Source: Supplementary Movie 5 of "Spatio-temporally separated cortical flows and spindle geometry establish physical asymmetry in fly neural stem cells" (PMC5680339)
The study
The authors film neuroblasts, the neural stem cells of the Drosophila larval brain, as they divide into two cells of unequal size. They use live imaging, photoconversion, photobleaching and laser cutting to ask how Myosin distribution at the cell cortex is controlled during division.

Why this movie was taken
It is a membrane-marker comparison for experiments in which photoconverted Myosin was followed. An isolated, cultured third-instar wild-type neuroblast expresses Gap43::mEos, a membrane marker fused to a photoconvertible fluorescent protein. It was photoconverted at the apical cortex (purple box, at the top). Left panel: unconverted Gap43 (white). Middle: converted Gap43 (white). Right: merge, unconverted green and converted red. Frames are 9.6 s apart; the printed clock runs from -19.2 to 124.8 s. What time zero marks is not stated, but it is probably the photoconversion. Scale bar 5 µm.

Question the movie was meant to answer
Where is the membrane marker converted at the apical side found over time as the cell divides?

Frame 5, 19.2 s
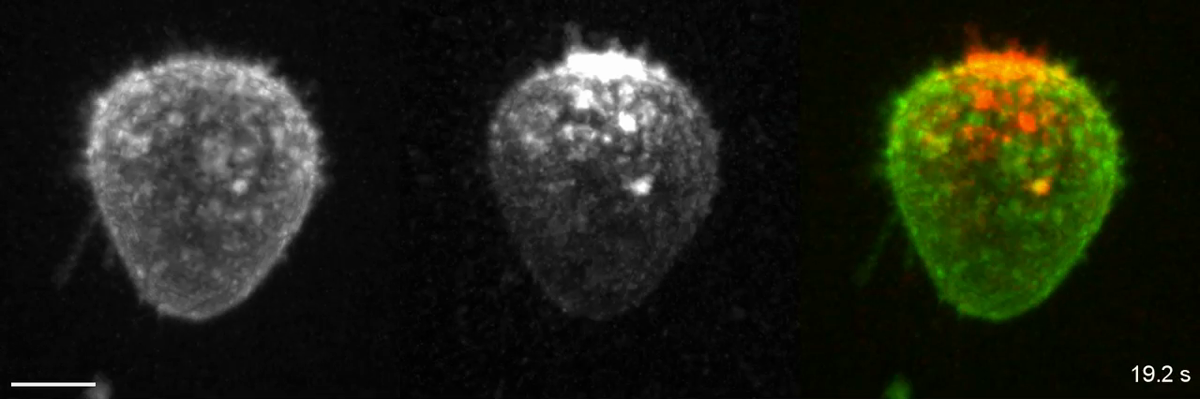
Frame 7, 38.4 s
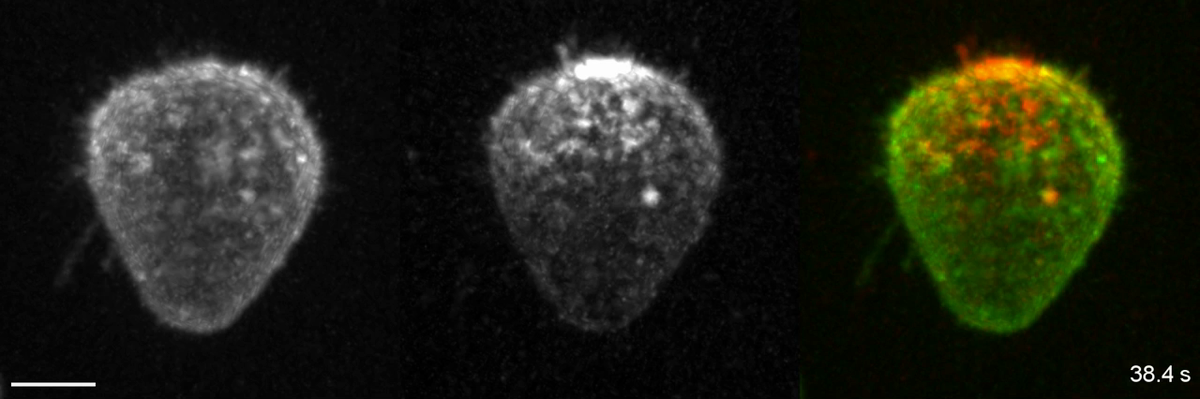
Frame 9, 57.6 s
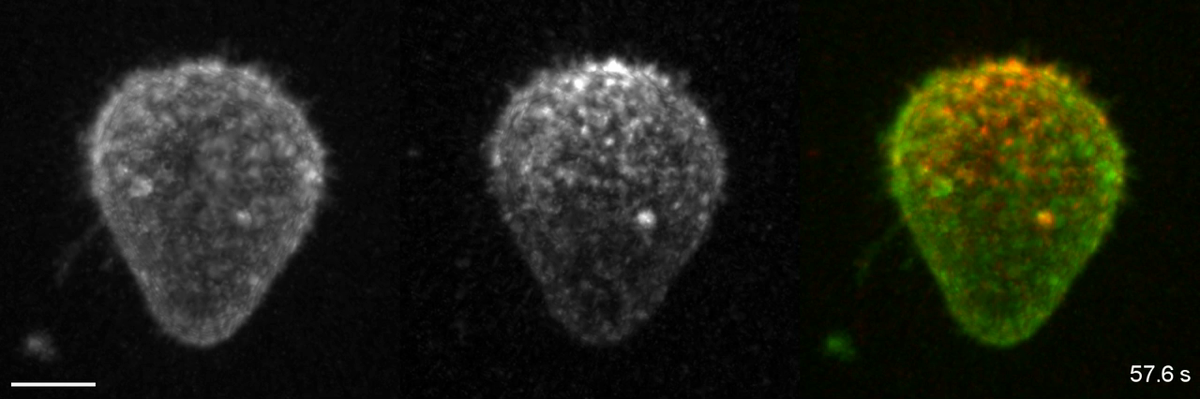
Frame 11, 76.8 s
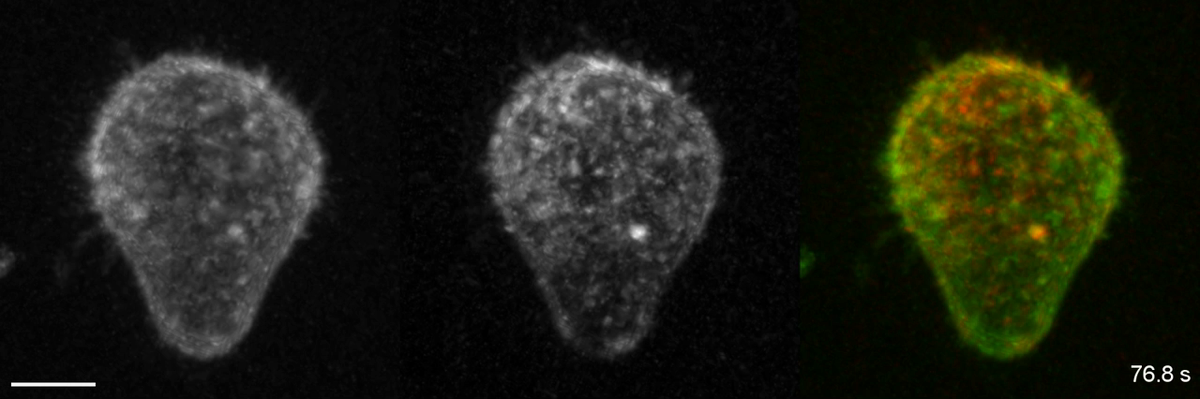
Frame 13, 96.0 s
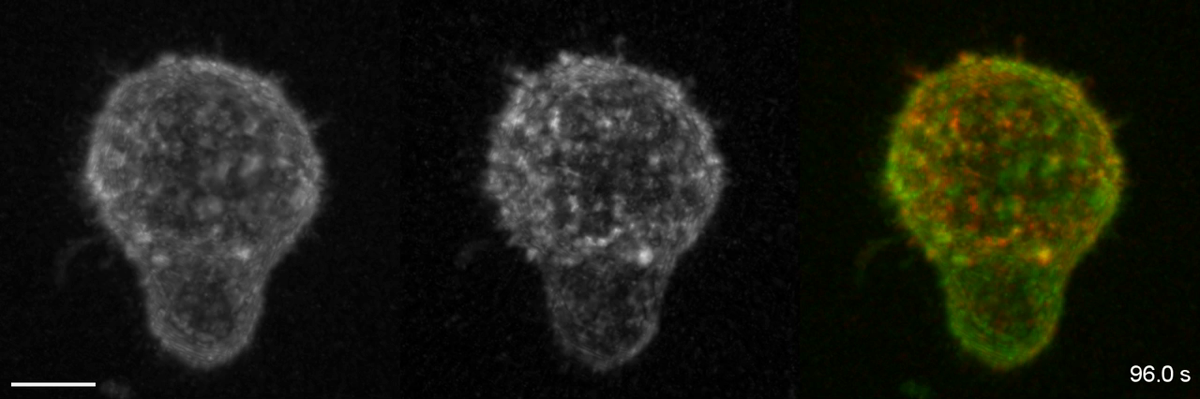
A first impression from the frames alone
Two separate membrane patches move basally together and stop beside the neck while the bulk marker only spreads. Seen: between 19.2 and 96.0 s the spot moves basally by about 4 µm and the opposite patch by about 5 µm, farther than the basal pole advances over the same period. Both stop beside the neck. The apical pole never clears of converted Gap43. Established: basally directed movement of membrane domains after anaphase onset has been reported in neuroblasts (PMC8174105). Inference: the same lipid-anchored marker seems to show two modes, diffusion in flat membrane and convection in folds or domains tied to the cortex. A bulk membrane control would hide the second mode.

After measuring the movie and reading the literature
Membrane patches ride toward the division furrow
In one dividing fly neural stem cell, a membrane marker used as a "does not flow" control does spread overall, but two bright patches and much of its fine speckle also travel toward the division neck at up to about 0.1 µm per second and stop there together.

What could not be tested comes first: this movie has no Myosin, no inhibition, no z and no endocytic dye, and it is one cell. Cause and surface position are therefore inference.

Gap43 is a lipid-anchored membrane marker used as a control for Myosin flow. The authors convert it apically, see it spread, and conclude it does not behave like Myosin. The first reader saw two patches travelling basally.

Both patches (2 of 2) do so. Between 19.2 and 96.0 s the bright spot moves 4.1 µm and the opposite patch about 5.5 µm, while the basal pole advances 2.8 µm; both then stay beside the neck. They are not alone. Converted texture over the cell centre moves basally at up to 94-107 nm/s and halts at 96 s, above a flipped-image null and with displacements that add over two frames. Of automatic tracks before the stop, 36 of 55 converted and 29 of 56 unconverted go basally and 7 and 2 apically; afterwards 4 of 14 and 3 of 14 are basal. These small tracks have a high chance background, so I rely on direction and timing. Central unconverted texture is static, which excludes drift but also means not everything in the projection flows.

The likeliest explanation is the anaphase cortical flow already described. Membrane domains move toward the emerging furrow (PMC8174105), and aPKC patches at 0.04 µm/s (PMC6524966). A converted-Myosin front in Movie 2 moves about 89 nm/s. So the transport itself is known.

'Diffusion in flat membrane, convection in folds' is only partly supported. Bulk intensity does spread (apical relative ratio 2.1 to 1.0). The spot stays richer in converted marker than the cell in 14 of 14 frames, which does not suit an open fold. But its core is clipped in frame 5, and its rim falls from 3.0-4.3 to 2.3-2.6 times the cell before turning noisy, so partial exchange remains possible. The opposite patch shows no clear retention: 1 of 2. The spot may be a vesicle, a narrow-necked invagination or an aggregate. In Movie 6 the converted shoulder is still richer than the other at 157.5 s (0.81 versus 0.48) but the two are converging; it starts too late to test transport.

Supplementary Fig. 2j shows this cell, and 2m scores 15 of 15 apical conversions as spread. I found no tracking of its features in what I read. The movie adds a pulse-label view, in one cell, of spreading and transport together. It leaves intact the claim that Gap43 does not concentrate at the furrow (about 1.1 times the mean).

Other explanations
1. Vesicles or endosomes below the surface (about 20% for most features; about 60% that the single spot is vesicular or otherwise closed). For: retained converted fraction; the spot is about 2 µm basal to the box yet converted at 0 s (scattered or out-of-focus conversion light also possible). Against: the opposite patch ends near the outline, and texture shares speed and stop time. Needs z and an endocytic dye; cannot be run.
2. Passive shape change (about 10%). For: the basal pole advances 2.8 µm. Against: features move 4.1 and about 5.5 µm and stop at the neck. Local stretch is not excluded; needs blocked flow.
3. Stage drift or projection artefact (below 3%). Apical pole and central unconverted texture stay put.
4. A diffusing front mistaken for movement (below 5% in the centre). Texture displacements add over two frames.

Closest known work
Nearest: PMC8174105 (opened). Same: neuroblast membrane domains reverse in anaphase and move toward the emerging furrow; polarity movements need actin. Differs: whole-marker imaging every 20 s in brains; my keyword search of it found no photoconversion, FRAP or exchange test.
PMC6524966 (opened): aPKC patches spread to the furrow at 0.04 +/-0.03 µm/s; different molecule.
PMC10331462 (opened): PH domains reverse at anaphase; Gap43 shows apical protrusions; no converted pool.
PMC8641948 (opened): actin and aPKC move together to the furrow.
Left as new: only that, in one cell, a pulse-labelled lipid-anchored marker shows overall spread and directed transport together, and that one carried spot keeps a distinct converted fraction.

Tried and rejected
Drift: rejected. 'Only two patches': rejected. Chance matching: rejected for the central window, not for single small tracks, whose flip null is about half the real number. Single-seed tracks in the converted channel jump between features and were not used. A check returned no output and was rerun as checks. Spot core clipping: checked; it weakens 'no decline', so I no longer claim it. Retention as a general property: rejected, 1 of 2 features. Transport in Movie 6: not found, filming starts too late. Bright-versus-dim puncta ratios in Movie 6 are selection-biased; whole-shoulder medians used. Furrow enrichment of converted Gap43: about 1.1 times the mean, so the authors' statement holds. Bleaching (unconverted mean 67 to 41) raises all ratios; same-frame whole-cell ratio used.

